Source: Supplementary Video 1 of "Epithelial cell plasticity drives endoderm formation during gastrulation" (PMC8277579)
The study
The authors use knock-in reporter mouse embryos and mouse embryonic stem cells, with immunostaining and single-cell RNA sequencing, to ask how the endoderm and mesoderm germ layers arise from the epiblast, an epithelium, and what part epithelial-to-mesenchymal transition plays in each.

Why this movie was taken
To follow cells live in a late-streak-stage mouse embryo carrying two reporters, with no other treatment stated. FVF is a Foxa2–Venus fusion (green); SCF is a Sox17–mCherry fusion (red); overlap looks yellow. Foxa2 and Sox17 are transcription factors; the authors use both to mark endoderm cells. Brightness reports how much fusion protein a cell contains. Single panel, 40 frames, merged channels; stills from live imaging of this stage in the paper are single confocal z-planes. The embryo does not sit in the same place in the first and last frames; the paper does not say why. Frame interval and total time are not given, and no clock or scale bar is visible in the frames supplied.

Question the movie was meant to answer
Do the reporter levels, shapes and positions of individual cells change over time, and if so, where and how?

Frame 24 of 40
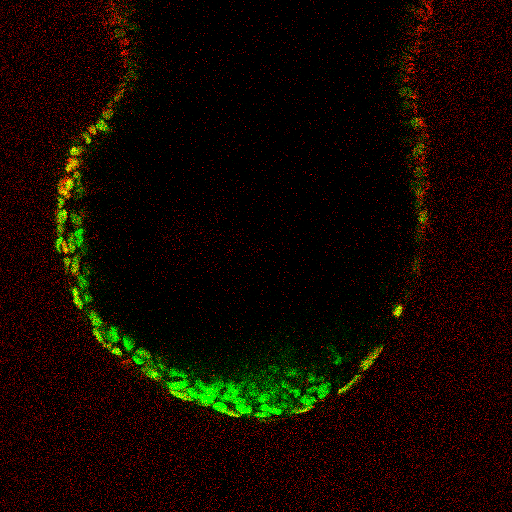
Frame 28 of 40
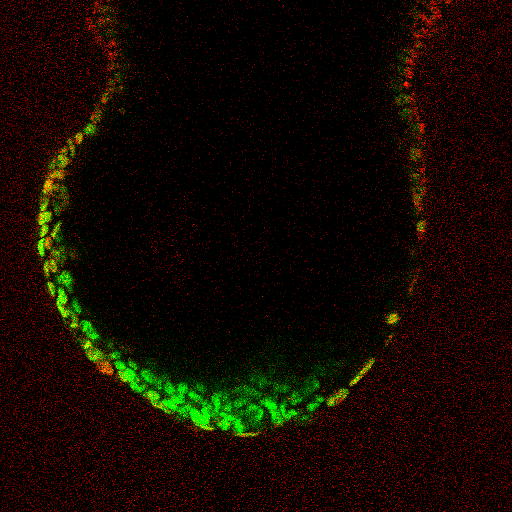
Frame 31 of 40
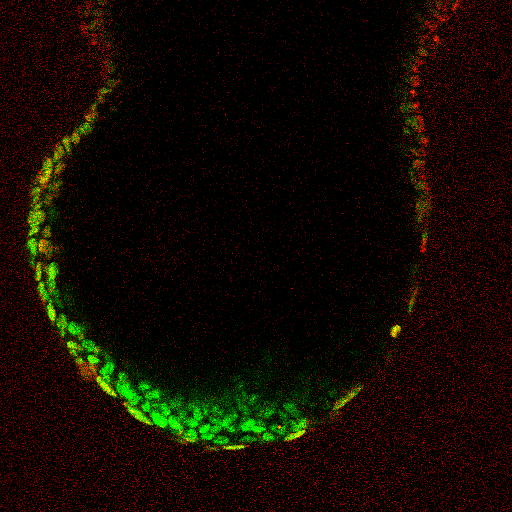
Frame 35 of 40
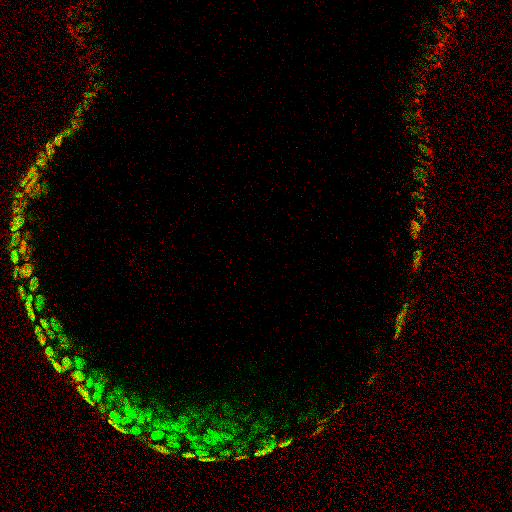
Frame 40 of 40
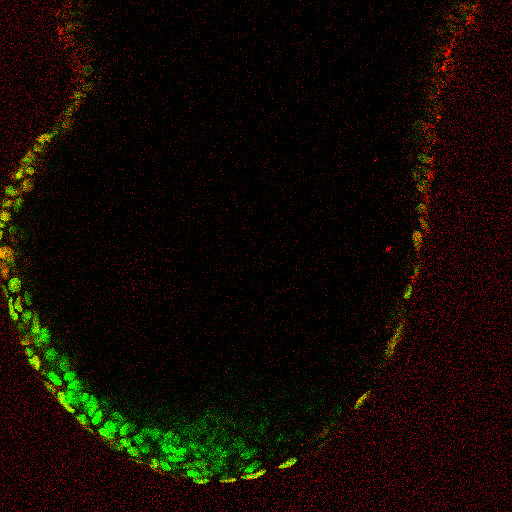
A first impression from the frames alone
Inner Foxa2-high cells outrun the endoderm that covers them. The inner population lengthens into a long anterior band, and one inner cell passes beneath a flat double-positive cell during frames 31-35. Earlier, the core and outer landmarks had shifted mostly together. The change from shared movement to slip between layers suggests a change in adhesion, matrix or motility at the interface. Known biology: axial mesendoderm migrates anteriorly from the streak's end. Inference: the endoderm may first be a coupled passenger and later a substrate. Broadening of the section is a confounder.

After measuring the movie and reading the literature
Some inner cells overtake the embryo's outer layer
Late in this one mouse-embryo movie, some cells just under the outer layer move toward the future head faster than the layer above them, but other inner cells do not, and one optical slice cannot tell whether this slipping truly begins midway.

The test that would decide this claim, three-dimensional tracking of both layers against a fixed embryo reference, cannot be run on one optical plane. The evidence that can be had is mixed.

In a late-streak mouse embryo, Foxa2-rich, Sox17-poor cells lie between the epiblast and an outer sheet carrying both reporters. The first reader saw the inner cells outrun that sheet on the anterior flank, having earlier moved with it.

I straightened the outline and measured motion relative to one flat double-positive outer cell. Of 13 inner nuclei followed for at least five frames after frame 24, 7 gained on that cell and 6 lost ground, with no difference from outer nuclei (p=0.90). Among tracks starting at frame 31 or later, 3 of 6 inner and 0 of 3 outer nuclei gained at least 3 px per frame. One inner nucleus passes the flat cell and gains 35 px in frames 31-40, roughly 24-27 µm in 90 min on a scale inferred from the paper's stills, while an outer landmark keeps its distance.

Frame-to-frame steps agree for the end of the movie: green inner nuclei led in 8 of 8 frame pairs in frames 32-39 (mean 2.1 px, interval 0.9-3.1). Over all of frames 24-39 the interval includes zero, slip is weak behind the flat cell, and mixed-colour inner nuclei also lead. Near the flat cell, an analysis of all colours finds no lead in frames 32-35. So some inner cells slip late; a sliding tier special to Sox17-poor cells is not shown.

The supposed switch is weaker still. Steps before frame 24 show no net slip, but the bright inner front first falls about 75 px behind the outer cell and later overtakes it. The neck of the section narrows and widens over the same time, and tracks the inner signal (rho 0.80). A changing slice may explain the longer band and the onset. A slower outer sheet is also possible. Adhesion, matrix and protrusions are untested.

The source paper already says these progenitors migrate between the layers. Its only live figure, Extended Data Fig. 1a, stops at frame 5, and the passages read give no relative speeds. Reviews and mutant work describe anterior migration and displacement of overlying endoderm. I found no paper measuring slip between these layers in mouse, within open papers only. What remains is a modest measurement from one embryo.

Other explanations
1. Changing optical section, tilt or growth. FOR: neck width falls 312 to 268 px (frames 1-14), then rises to 375; maximum width 329 to 437; neck/max ratio tracks inner green ahead of A, rho 0.80 (both series drift, so correlation only). AGAINST: one 10-frame nucleus with fixed outer spacing. Main cause of band lengthening and apparent onset 0.5; sole cause of late slip 0.2.

2. Misidentified nuclei. FOR: mismatched frames accepted 61 of 150. AGAINST: errors centre near zero, late frame pairs are 8 of 8 positive. Sole cause 0.1.

3. Outer sheet slowed rather than inner cells sped up. FOR: A moves only 8 px in frames 31-35 (151 to 159), slower than its usual pace. Not separable without a fixed reference. 0.3.

4. Inner cells brightening in place. May extend the front; does not explain tracked nuclei. 0.1.

5. Changed adhesion or matrix at the interface. Untested. 0.1.

Rivals 2-4 can act together with the best explanation, so these do not sum to one.

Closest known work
NEAREST: PMC8277579 (source, opened): same movie; states that inner progenitors migrate between the layers. Left as new: only the measurement that some inner nuclei gain on the outer sheet.

PMC7618925 (opened; review): axial cells migrate anteriorly along the midline; whether overlying endoderm is displaced actively or passively is open. No inner-versus-outer tracking.

PMC4617976 (opened): anterior mesendoderm condenses at the midline and displaces overlying endoderm; needs Lhx1. No slip measurement.

PMC6450669 (opened): embryonic mesoderm mean 0.67 µm/min; endoderm precursors co-migrate. Our relative slip is about 0.27-0.3 µm/min (inferred scale); theirs is not relative to endoderm.

PMC5450328 (opened): endoderm cells travel along mesoderm wings before intercalating.

PMC12170898 (opened): cardiac mesoderm tracking; no layer comparison in passages read.

PMC3704669, PMC7695707: abstracts only. Viotti 2014 and Yamanaka 2007 known only through citing text.

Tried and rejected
Whole-layer windowed correlation: jumps to the search limit and disagrees in sign; not used for the claim. Front position as speed: depends on threshold (50 and 70 saturate at the strip edge) and correlates with section shape. Automatic long tracks: few, mixed; kept as evidence against a layer-wide claim. Image-frame velocities: embryo drifts and grows. Errors ended parts of; the needed analyses were redone in checks. Intermediate positions of the named nucleus in a check were entered by me from the pictures; its endpoints come from the tracker.

